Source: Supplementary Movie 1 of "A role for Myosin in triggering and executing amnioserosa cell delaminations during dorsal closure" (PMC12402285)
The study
The authors film living Drosophila embryos to study how individual cells leave the amnioserosa, an extra-embryonic epithelium on the dorsal side, flanked by the lateral epidermis. They look at cell shape and the actomyosin cytoskeleton, and perturb Myosin activity in the whole tissue or in groups of cells.

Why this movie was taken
It is the baseline whole-tissue recording and an unperturbed control. Genotype AS-GAL4, ECad:GFP (amnioserosa driver, no UAS transgene listed). E-cadherin tagged with GFP marks cell-cell junctions, so it outlines cells; the display appears to be inverted greyscale, with dark meaning more signal. Single panel, dorsal side imaged. Methods for whole-tissue imaging: confocal maximum projections of 15–30 sections 1–1.5 µm apart, every 2 min, at 25–28 °C. The printed clock runs from -40 to 188 min; 0 min is a staging landmark based on the position of the posterior spiracles. Scale bar 10 µm. Anterior–posterior direction is not labelled.

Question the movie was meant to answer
How do amnioserosa cells and their junctions change over time, and do individual cells leave the tissue; if so, where, when and with what local geometry?

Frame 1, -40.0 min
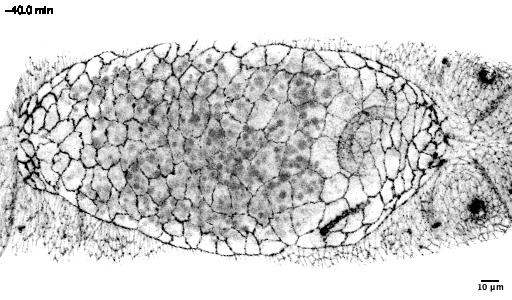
The amnioserosa is a single sheet of large, flat cells covering the yolk on the embryo's dorsal side, and here it still fills a wide, eye-shaped gap between the two flanks of small, tightly packed epidermal cells. E-cadherin:GFP marks the adherens junctions that bind these cells and carry tension between them. In dorsal closure generally, pulsing actomyosin shrinks amnioserosa apices, an actin cable at the epidermal margin helps draw the flanks together, and zippering at the two corners (canthi) seals them. A minority of cells drop out of the sheet early, and this unperturbed recording asks which ones, when, and with what local geometry.

At -40 min the tissue appears to be at the start of closure, with the germ band retracted. Central cells are broad and irregular, many with wavy junctions, which suggests those contacts are not pulled taut. Cells crowded into the canthi are smaller, with denser E-cadherin. The paired E-cadherin-rich whorls beyond one canthus are probably the posterior spiracles, making that end posterior. Because this is a projection, the granular signal under central cells is probably yolk, and the curved band near the posterior is probably hindgut. One frame cannot show whether any small cell is leaving.

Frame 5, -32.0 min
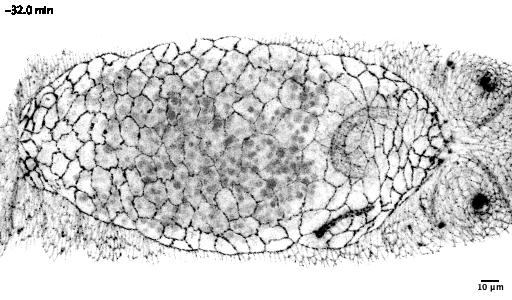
The amnioserosa cells keep changing shape individually, but the opening makes almost no net progress toward closure. Central apices bulge, narrow and swap straight for wavy junctions between 2-min frames, while the eye-shaped opening keeps nearly the same length and width, and neither canthus visibly zippers. This fits unsynchronised actomyosin pulses, in which one cell's contraction stretches its neighbours and little is gained. Pulses in early amnioserosa typically last a few minutes, so this sampling cannot time them, and myosin is not labelled.

The posterior epidermis is already moving, however: the two posterior spiracles draw together from about 72 to 66 µm, so the posterior flanks start converging before the opening itself shrinks. Deeper organs move too. The curved band, probably hindgut, shifts a few micrometres anteriorly while the posterior canthus holds still, so it slides beneath the sheet. The granules also rearrange against the junctions, supporting their identity as yolk.

I can follow no cell through to disappearance. A very small, round outline near the anterior canthus now stands out. It could be a shrinking apex, but a transient constriction is equally possible until later frames show whether it persists.

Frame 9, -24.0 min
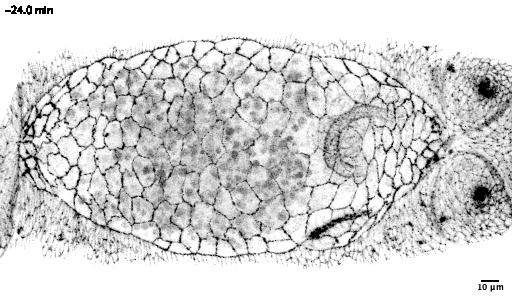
The amnioserosa is still redistributing area among its cells rather than shrinking. Central apices widen, narrow and change outline within 2 to 4 min, and neighbours change in different directions, so the opening keeps its width and neither canthus advances by more than about 1 µm. The early pulsing state therefore persists, probably driven by asynchronous actomyosin contractions that relax before any gain is locked in. The posterior flanks nevertheless keep converging, with the spiracles drawing in from about 66 to 58 µm apart.

One margin does look different: where bulging amnioserosa cells scalloped the epidermal edge on one flank, the edge now follows a smoother arc. This could mean rising tension along the epidermal actin cable, but edge cells flattening during their own cycles would look the same.

The probable hindgut moves about another 4 µm anteriorly, and the E-cadherin-rich rod near the opposite flank shifts with it. The rod is perhaps a Malpighian tubule attached to the gut, so the deep organs may be moving together.

The round outline near the anterior canthus appears to open back into an ordinary polygonal apex within a few minutes, so it was probably a transient constriction rather than a departure. I can follow no clear extrusion.

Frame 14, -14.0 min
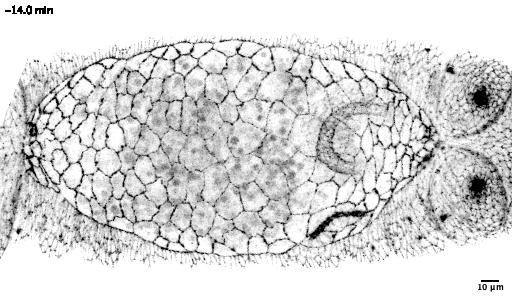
The opening makes its first net gain, and along its length: both canthi move inward, shortening it by about 8 µm of roughly 230 µm in 10 min, while its widest part narrows by only about 2 µm. The posterior spiracles draw steadily toward the midline, from about 59 to 49 µm apart, so the posterior flanks are converging.

Amnioserosa contraction, tension in the epidermal actin cable and early zippering could all contribute. The epidermis beyond each canthus also shifts inward and I see no clear new seam, so this is probably tissue being drawn in more than flanks sealing.

Central cells still fluctuate individually. Near the posterior canthus, small amnioserosa cells remain crowded, with many elongated across the embryo, and their dense E-cadherin junctions rearrange between frames. Apices may be shrinking or leaving here, but I cannot follow one to disappearance. The probable hindgut advances another 4 µm, now alongside the posterior canthus.

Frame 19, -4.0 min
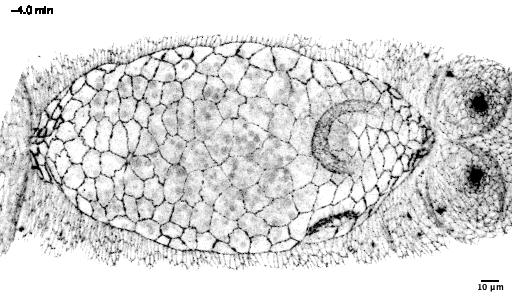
One amnioserosa cell now constricts steadily in a way that points to an individual departure. In the anterior third, near the midline and well away from the margin, an apex of about 60–70 µm² at -14 min shrinks to about 20 µm² by -6 min and roughly 15 µm² by -4 min. The surrounding cells taper toward it, and their junctions draw together into a rosette around one E-cadherin-rich point. Neighbours make this pattern when they close over a shrinking apex. The area falls for about 10 min without a lasting rebound, which is longer than the few-minute pulses known in early amnioserosa, so extrusion is more likely than a deep transient constriction; re-expansion would still argue against it.

Closure continues slowly. The opening shortens by about another 4 to 6 µm, and its widest part barely narrows. The spiracles converge faster, from about 49 to 40 µm apart, so the posterior flanks are drawing together well ahead of the mid-flanks. Small cells at the posterior canthus stay crowded, with dense junctions pressed against the margin, but I can resolve no definite loss there. The probable hindgut advances about 3 µm.

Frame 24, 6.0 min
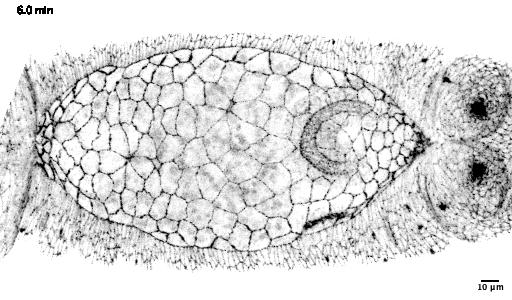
The amnioserosa probably completes two individual extrusions and begins a third. At the anterior rosette the shrinking apex is gone by about 0 min, and the neighbours still meet at one E-cadherin-rich point at 6 min. Midway along the sheet, between the midline and one margin, a second cell constricts from about 90 µm² at -2 min to a star of about 40 µm² at 2 min and 16 µm² at 4 min. By 6 min it has closed to a dense point where the surrounding junctions meet in a rosette. Just posterior to the first rosette, a third apex shrinks from about 55 to 20 µm² between 0 and 6 min. The neighbours are probably sealing over cells that constrict and drop basally, though this projection cannot show the cell bodies leaving. All three sites lie well away from the margin and canthi.

Closure has also quickened: the opening shortens by about 6 µm and its widest part narrows by about 4 µm, while the spiracles converge from about 40 to 34 µm apart. At the posterior canthus, elongated cells become smaller and rounder, and dense junctions gather into a tighter point. This suggests zippering is starting there, but tissue being drawn in could look similar. The probable hindgut advances about 6 µm.

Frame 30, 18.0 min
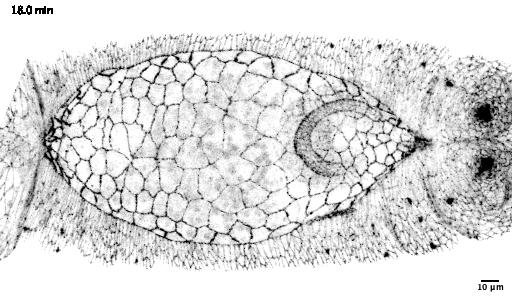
The amnioserosa is now losing area in both directions: the opening shortens by about 10 µm, its widest part narrows by about 6 µm, and the spiracles converge from about 34 to 29 µm apart. At the posterior canthus, the E-cadherin-rich point lengthens into a short tail on the midline while the open cells in front of it retreat. This strengthens the case for zippering, with small amnioserosa cells probably being compressed or internalised beneath the meeting flanks, though I cannot follow individual losses there. The anterior canthus also advances, but the epidermal fold beyond it moves too, so tissue is at least partly being drawn in.

The third shrinking apex closes by about 10 min, and its neighbours meet at a new rosette roughly 15 µm posterior to the first one, so cells are probably leaving close together in the anterior third. The mid-sheet rosette keeps its dense point to about 14 min, then disperses by 16 to 18 min without a small apex reappearing. That fits neighbours remodelling their contacts after an extrusion. Junctions still converge at the first anterior site, but less densely. Nearer the anterior canthus, a wavy-edged cell elongated across the embryo narrows from about 110 to 70 µm² between 14 and 18 min, so it may be the next to go. The probable hindgut moves about 3 µm anteriorly.

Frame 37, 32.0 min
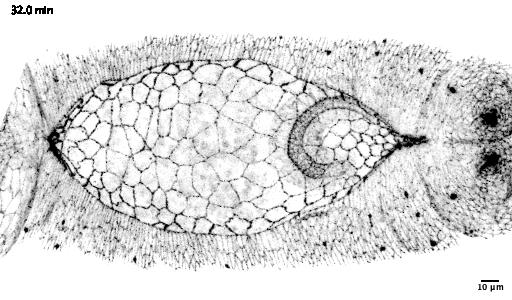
The amnioserosa loses cells individually in the anterior third while zippering becomes well established posteriorly. The narrow, wavy-edged cell shrinks from about 70 µm² at 18 min to 28 µm² at 20 min; by 22 to 24 min its two long sides have merged into one junction. A sliver-like cell nearer the opposite flank closes into a dense straight line at about 22 min. These departures leave a new junction between former flanking neighbours instead of a rosette, as expected when an elongated apex closes sideways. Between the two earlier anterior rosettes, a triangular cell falls from about 110 µm² at 20 min to 50 at 26 and 13 at 30 min, and only a tiny E-cadherin-rich remnant is left at 32 min. No cell bodies are seen dropping, but these apices do not re-open.

The midline tail at the posterior canthus roughly doubles, from about 9 to 17 µm. Its far end barely moves, while the open amnioserosa in front of it retreats about 9 µm, so new seam is being added. Small cells at this corner, and a row along one posterior flank, narrow into dense junctions against the epidermal edge, probably being tucked under it.

The anterior canthus advances only about 3 µm, but its crowded junctions condense into a knot from about 24 min. The mid-flanks close faster too: the widest part narrows by about 10 µm in 14 min. The spiracles reach about 24 µm apart. The rod-like deep organ fades, probably sinking or becoming covered by the flank.

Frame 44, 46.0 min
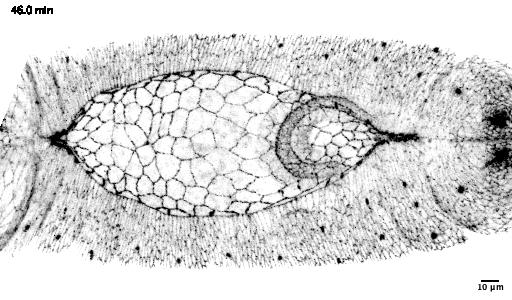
The amnioserosa has entered a faster phase of closure, with sheet contraction and zippering now acting together. Its widest part narrows by about 16 µm in 14 min, against 10 µm over the previous interval, and the opening shortens by a similar amount. The narrowing far from the canthi points to shrinking apices and margin tension. Central cells look smaller, with straighter junctions, so contractions are probably being retained rather than relaxed.

The anterior canthus now draws its E-cadherin-rich knot into a short midline tail, supporting zippering there too. The posterior tail lengthens from about 16 to 22 µm. Along one posterior flank, a row of amnioserosa cells flattens into a thin strip against the epidermis, probably being tucked under it.

In the anterior third, the last remnant of the triangular apex closes at about 34 min, completing its loss from the surface. Its neighbours keep meeting at that vertex, which becomes a dense E-cadherin-rich point from 40 to 46 min. This is probably junction material concentrated where the departed cell's contacts were pulled together, rather than a new departure. Beside it, a narrow cell elongated across the embryo still holds an area of about 100 µm².

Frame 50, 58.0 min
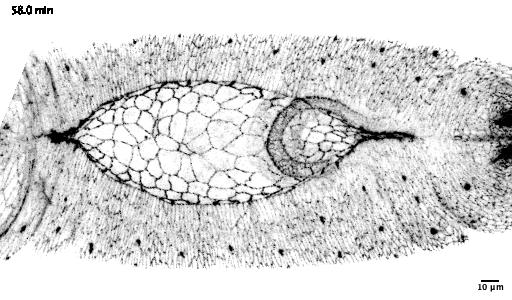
Two more amnioserosa cells in the anterior half now shrink steadily. The narrow cell elongated across the embryo loses area from about 107 µm² at 48 min to 53 at 54 and 15 at 58 min, when its long sides nearly touch. Just off the midline, a rounded cell of about 120 µm² at 50 min becomes a small wavy-edged apex of about 28 µm² by 58 min. Neither rebounds, so both are probably constricting ahead of extrusion, by two routes: one closes sideways toward a single junction, while the other draws its neighbours toward a point. The dense point nearby remains attached to junctions until about 54 min; by 56 to 58 min it lies apart from them, within a neighbour's outline. It is probably leftover junction material from the triangular cell that closed there earlier, although a detached E-cadherin cluster is possible.

The sheet keeps up its fast contraction: its widest part narrows by about 13 µm and the opening shortens by about 15 µm in 12 min, with no clear further acceleration. Both canthi leave more E-cadherin-rich midline tail behind them as they advance, from about 23 to 30 µm posteriorly and 10 to 16 µm anteriorly, so zippering contributes from both ends. Cells along the flanks flatten into dense strips against the epidermis, while central apices remain larger and paler.

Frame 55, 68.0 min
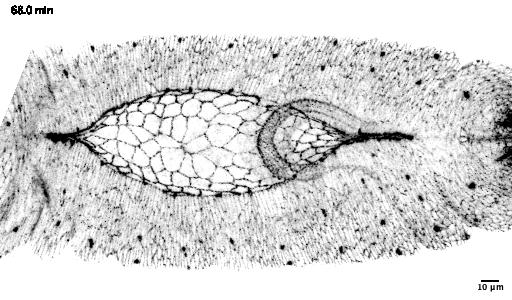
The amnioserosa completes two probable extrusions in its anterior half. The narrow cell elongated across the embryo is gone by about 60 to 62 min, its two long sides replaced by a single junction, so it leaves no rosette. Just off the midline, the small wavy-edged apex shrinks to about 17 µm² at 60 min and is closed by 62 min; junctions then radiate from nearly one point, and still do at 68 min. I can follow both apices from ordinary size, which makes departure more likely than a junction exchange, although no cell body is seen dropping. The detached E-cadherin point nearby is no longer distinct after about 62 min, as expected if junction remnants were cleared.

The sheet keeps contracting at about the same pace, with its widest part narrowing by about 9 µm and the opening shortening by about 11 µm in 10 min. Zippering continues at both canthi, whose E-cadherin-rich tails reach about 36 µm posteriorly and 21 µm anteriorly. Near the posterior canthus, open cells narrow and elongate along the midline, probably squeezed sideways by the converging flanks. The probable hindgut advances about 5 µm beneath them.

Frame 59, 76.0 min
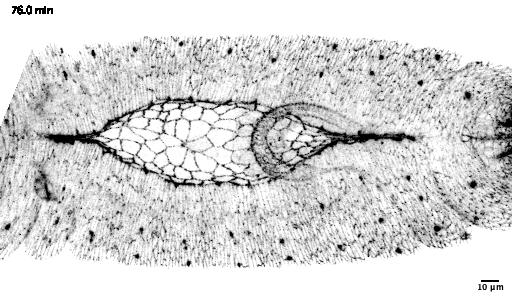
The amnioserosa now closes faster along both axes. Its widest part narrows by about 12 µm in 8 min, roughly 1.5 µm per minute against 0.9 before, with both flanks contributing. The opening shortens by about 17 µm. The E-cadherin-rich tails lengthen from about 37 to 45 µm posteriorly and 19 to 28 µm anteriorly with little movement of their outer ends, so zippering has picked up at both canthi. As the angle between the flanks sharpens, less sheet remains for each new length of seam to cover.

Amnioserosa cells along both flanks flatten into dense strips, probably being tucked under the epidermis, while central apices stay larger. Uneven cell size therefore seems to reflect position as well as contraction.

The rosette off the midline persists and tightens to one compact E-cadherin-rich point by 76 min. About 14 min without re-opening argues against a transient pulse and favours extrusion, though no cell body is seen leaving. Nearby narrow cells elongated across the embryo remain open, so they are not yet losses.

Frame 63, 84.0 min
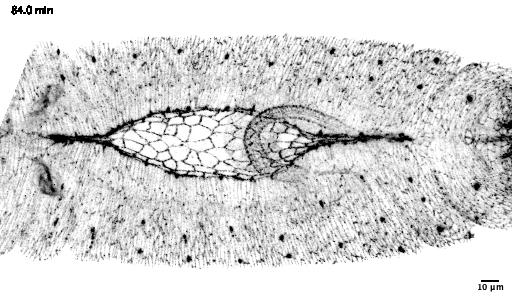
The amnioserosa neighbours that gathered at the off-midline rosette are now settling into new contacts, which strengthens the case for a completed extrusion. The compact E-cadherin-rich point loosens by 78 to 80 min, and by 84 min the junctions meet along a short line rather than radiating from one spot. No small apex re-opens, so the vertex is probably being resolved after a cell left, although resolution of a junction exchange could look similar.

Zippering continues briskly. The opening shortens by about 17 µm, and the seam tails lengthen from about 45 to 53 µm posteriorly and 27 to 34 µm anteriorly. The widest part narrows by only about 7 µm, so the earlier burst of narrowing has eased, and canthus advance now dominates the shortening. Marginal amnioserosa cells keep flattening against the epidermis, probably being tucked under, while central apices stay larger. The probable hindgut advances about 4 µm beneath the shrinking sheet.

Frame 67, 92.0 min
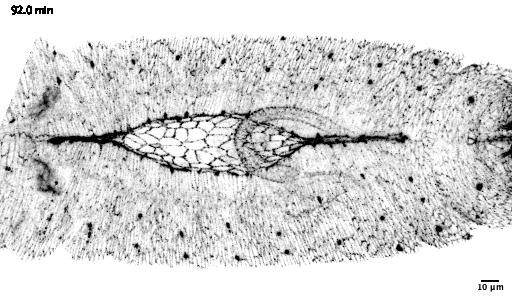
The amnioserosa keeps shrinking steadily while zippering closes it from both ends. The opening shortens by about 13 µm and its widest part narrows by about 6 µm in 8 min, slightly slower than the previous interval's shortening. The seam tails lengthen to about 39 µm anteriorly and 56 µm posteriorly, and their outer ends barely move, so new seam is still being added at the canthi.

Central apices now contribute visibly. Several cells I can follow mid-sheet lose area and keep their neighbours, which points to retained apical contraction rather than cell loss. Marginal cells stay flattened in strips along the epidermal edge, and cells near the posterior canthus are small, tapered toward the seam and increasingly crowded, probably by the converging flanks.

The former off-midline rosette does not re-form or re-open a small apex, which still favours extrusion. One cell near the midline in the anterior half behaves differently from its neighbours: its apex thins from about 47 to 19 µm² between 84 and 90 min, and its two long sides nearly touch at 92 min. It may be another departing cell, but the converging flanks could also be squeezing it flat. The probable hindgut advances about 4 µm beneath the sheet, with a lobe now clearer under one flank.

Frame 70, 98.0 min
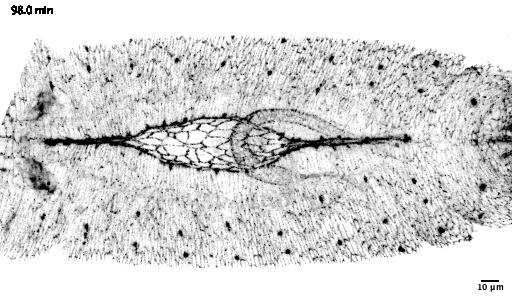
Zippering picks up again and is now the main process closing the amnioserosa. The opening shortens by about 14 µm in 6 min, slightly faster than before, while its widest part narrows by only about 4 µm. The seam tails reach about 49 µm anteriorly and 63 µm posteriorly. Some of this gain is not new seam: the outer ends move apart, by about 3 µm anteriorly and 1.5 µm posteriorly. Nearby epidermal landmarks shift the same way, so the dorsal epidermis seems to be lengthening slightly along the body axis, perhaps as resistance from the open sheet falls.

Near the anterior canthus, amnioserosa cells taper into the narrowing corner, and the marginal strips merge into the E-cadherin-rich seam, probably by being tucked beneath the meeting flanks. The thin cell near the midline closes to one dense junction by about 96 min, so its apex is lost, though crowding makes extrusion hard to separate from compression. In the anterior half, one cell between the midline and a flank has a small, boxy apex by 96 to 98 min. It remains open, so ordinary contraction explains it as well as early extrusion does. The probable hindgut advances about 3 µm.

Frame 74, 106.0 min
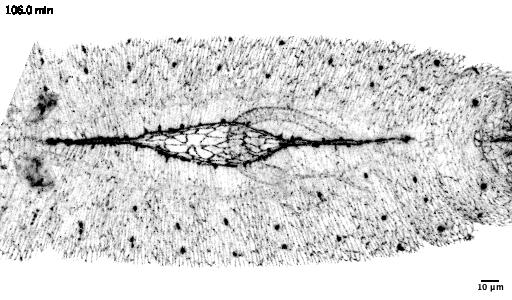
The amnioserosa keeps shrinking but closure slows. In 8 min the opening shortens by roughly 8 µm, against about 14 µm in the previous 6 min, and its widest part narrows by about 4 µm. Both seam tails lengthen while the flanks fold in marginal strips of flattened amnioserosa, so zippering probably continues, only less briskly.

Central cells now change shape unevenly. A few near the midline in the anterior half become rounded, with curved, E-cadherin-dense borders, next to one large apex whose other contacts look faint and broken. Contracting neighbours may be buckling slack junctions or loosening adhesion, but contacts dipping out of the projection's bright planes could look the same.

The boxy apex flagged at 98 min appears flattened but still open, and no new rosette forms. A central cell stretched along the body axis thins until only a single dense junction remains by about 104 min. Its apex appears lost, but squeezing by the converging flanks explains this as well as extrusion does. The probable hindgut nearly stalls, advancing only about 1–2 µm, and its front edge fades, perhaps as it sinks deeper.

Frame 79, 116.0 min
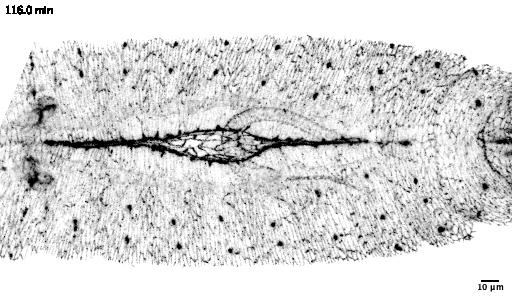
Zippering regains pace and is again the main process closing the amnioserosa. In 10 min the opening shortens by roughly 18 µm and its widest part narrows by about 6 µm, with both flanks still converging. Both seams lengthen as the canthi advance.

The posterior seam is also maturing. Near its older end, the continuous E-cadherin-rich line thins from about 108 min and becomes broken by 116 min, leaving a dense spot at the tip. Amnioserosa cells trapped beneath the seam may be sinking or disassembling there, or epidermal junctions may be settling to ordinary E-cadherin levels.

The large central apex with faint contacts shrinks steadily rather than reopening, so it probably contracts while its slack junctions crumple. Its neighbours flatten along the body axis. Crowding makes individual fates hard to follow, and I see no convincing extrusion.

The probable hindgut resumes its advance, by about 3–5 µm. Its front edge is again visible, so my suggestion that it was sinking now looks weak.

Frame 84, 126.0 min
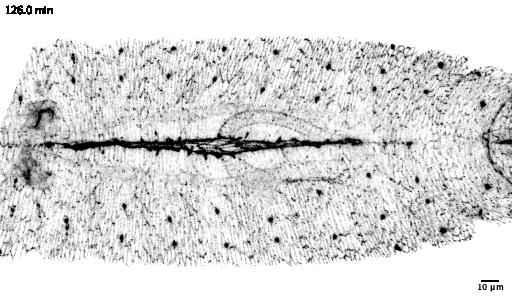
The amnioserosa collapses from an open lens to a slit as both flanks converge and the seams close in from each end. Its widest part narrows steadily from about 19 to 10 µm, faster than in the previous interval, and the opening shortens by roughly 20 µm. The last large, pale apices disappear between about 118 and 126 min. Remaining junctions crowd into an E-cadherin-rich mesh, so cells are probably compressed and tucked beneath the epidermis together; I can identify no individual extrusion.

The anterior seam is now maturing as well. Its oldest stretch, between a pair of deep E-cadherin-rich structures that has darkened at the anterior end since about 76 to 84 min, thins and becomes punctate. The broken posterior end keeps losing its dense portion. Sinking amnioserosa or settling epidermal junctions could explain both.

The epidermis lengthens along the body axis: landmarks near the anterior end move about 3–6 µm anteriorly, and those near the posterior end 1–2 µm posteriorly. The probable hindgut advances about 4 µm anteriorly beneath it.

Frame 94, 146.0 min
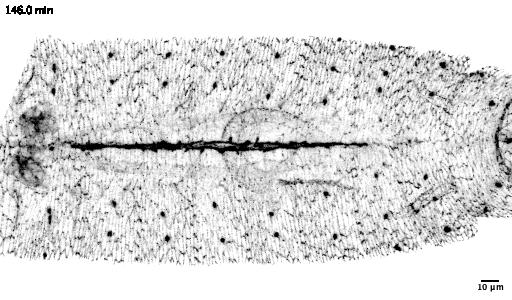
The amnioserosa has almost disappeared from the surface, and closure passes from shrinking the sheet to sealing the midline. The last mesh of apices collapses mainly by 136 min into closely apposed E-cadherin-rich lines, with the widest part falling from about 10 to 5 µm. Small gaps persist mid-seam at 146 min, so I would not call it fully sealed. Epidermal landmarks on both flanks move about 3 µm toward the midline, accounting for much of the narrowing.

The epidermis also lengthens along the body axis: landmarks near the anterior end shift roughly 5–12 µm anteriorly, and those near the posterior end 2–5 µm posteriorly. The dense cord does not follow at the anterior end. It loses its thin link to a terminal spot there by about 132 min, the spot then fades, and the cord's end withdraws about 5 µm. Much of the cord is therefore probably internalised amnioserosa slipping beneath new epidermal contacts, although fading junctional E-cadherin could contribute. No individual extrusion can be resolved. The probable hindgut loop rounds up but barely advances.

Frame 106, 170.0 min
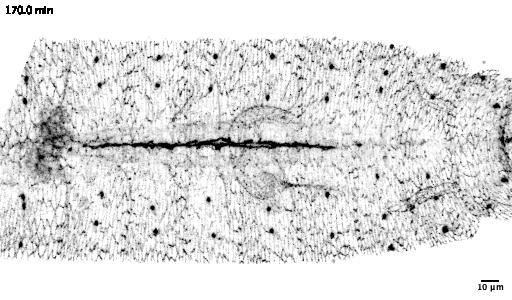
The flanks have now met along nearly the whole midline, and the system shifts from closing to clearing and reorganising. The E-cadherin-rich cord loses its side spurs, thins and shortens from about 160 to 140 µm. Its anterior end withdraws gradually, by about 7 µm. The posterior end mostly holds until the late 150s to 160s min, then breaks up, leaving an isolated spot. The remaining amnioserosa is probably internalised and disassembling, although sinking out of the bright planes would also thin it. A short stretch of paired lines remains mid-seam. No individual extrusion can be resolved.

The epidermis keeps moving forward over the anterior end: landmarks there travel up to 15 µm anteriorly, those mid-body only 2–4 µm, and posterior ones hardly at all. The paired deep structures move roughly 5–10 µm posteriorly and toward the midline, and merge, so they lie beneath the epidermis. Elsewhere, ring-gland primordia migrate dorsally and fuse with their partner at the midline (PMC9560620), which fits this behaviour; involuting head tissue is also possible. A deep gut lobe rounds up with the rod attached, supporting a tubule–gut connection.

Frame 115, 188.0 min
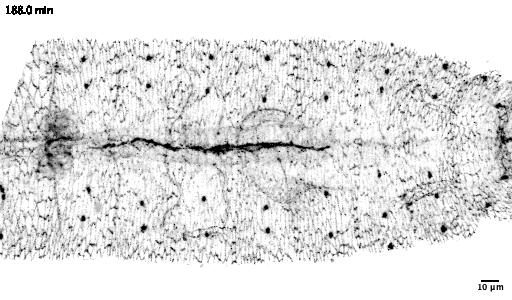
The epidermis now forms a continuous dorsal cover, and the internalised amnioserosa beneath it is probably losing its mechanical link to the surface. The E-cadherin-rich cord no longer runs straight: its anterior half starts to undulate by about 180 min and is clearly bowed by 188 min, as expected of slack tissue no longer pulled taut, although moving gut could also push it. The cord shortens by about 10 µm, mostly at that end. The isolated posterior spot fades and the last paired lines merge.

Epidermal landmarks near the anterior end move another 5–8 µm anteriorly, mid-body ones about 2–3 µm. The merged deep structure drifts about 3–5 µm posteriorly, again placing it below the epidermis. A transverse line across both flanks travels with the epidermis, so it is probably a segmental groove. The deep gut lobe loses its roundness, fades and shifts roughly 12 µm posteriorly, toward the attached rod.

Overall, the best extrusion candidates were isolated apices within the anterior half of the sheet before crowding, closing into either a rosette or a single new junction; later amnioserosa loss looks collective, with individual fates unresolved.

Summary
Dorsal closure replaces the amnioserosa with epidermis by combining apical contraction, convergence of the flanks and zippering. From -40 to about -20 min, amnioserosa cells exchange area with little net gain, probably through asynchronous actomyosin pulses, while the posterior spiracles already converge (72 to 58 µm). The opening shrinks clearly by -14 min. Posterior zippering is established by 18–32 min and anterior zippering by 46 min. The sheet falls from about 235 by 115 µm to 147 by 58 µm at 68 min and 83 by 23 µm at 106 min. The last open apices crowd into a slit by 126–146 min, and the flanks meet along nearly the whole midline by 170 min. Probable internalised amnioserosa persists as an E-cadherin-rich cord, which bows by 188 min.

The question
The movie answers this largely. Amnioserosa cells change from broad, wavy-edged polygons (-40 min) to smaller apices with straighter junctions, with flattened cells along the margins (68 min). Individual cells do disappear from the surface: eight interior apices, most followed from ordinary size, constrict and close, typically over about 8–16 min, at roughly 0, 6, 10, 22, 22, 34, 60 and 62 min. All lie in the anterior half or at mid-length, away from margins and canthi, and six fall in the anterior third. Two geometries recur. Compact apices pull their neighbours into a rosette (0, 6, 10, 34 and 62 min), whereas narrow, elongated ones close sideways and leave a single new junction (two at about 22 min, one at 60 min). The anterior bias is clear for resolved losses, but losses at the crowded canthi and margins cannot be counted. Two more thin cells vanish at about 96 and 104 min, when compression is an equal explanation. Cell bodies are not seen dropping. Other work reports about 10% of amnioserosa cells leaving, with junctions vanishing only when a cell leaves (PMC10775355), which makes simple neighbour exchange unlikely.

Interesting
1. E-cadherin-dense epidermal spots, sparse at -40 min, form a repeated pattern on both flanks by 68–188 min. They are probably constricted apices of developing sensory organs, possibly useful as segmental landmarks. I am moderately sure of this identity. Co-imaging a sensory-organ marker would test it.

2. A pair of deep, E-cadherin-rich structures darkens at the anterior end from about 76–84 min and merges at the midline by 170 min, while nearby epidermis moves up to 15 µm anteriorly over it. These are not the posterior spiracles, which lie at the other end and approach the edge of the field by 58 min. Ring-gland primordia, which fuse at the dorsal midline (PMC9560620), or involuting head tissue could explain them. I am confident of the motion but unsure of identity. Depth-resolved imaging with ring-gland and head markers would distinguish these.

3. The midline cord outlasts closure, shortens and bows, mainly anteriorly. Internalised amnioserosa may lose attachment to the epidermis and go slack before clearance, although gut movement could bend it. I am moderately sure it is amnioserosa. Amnioserosa-specific labelling with a death reporter would test its identity and fate, and laser cuts before and after bowing would test tension.

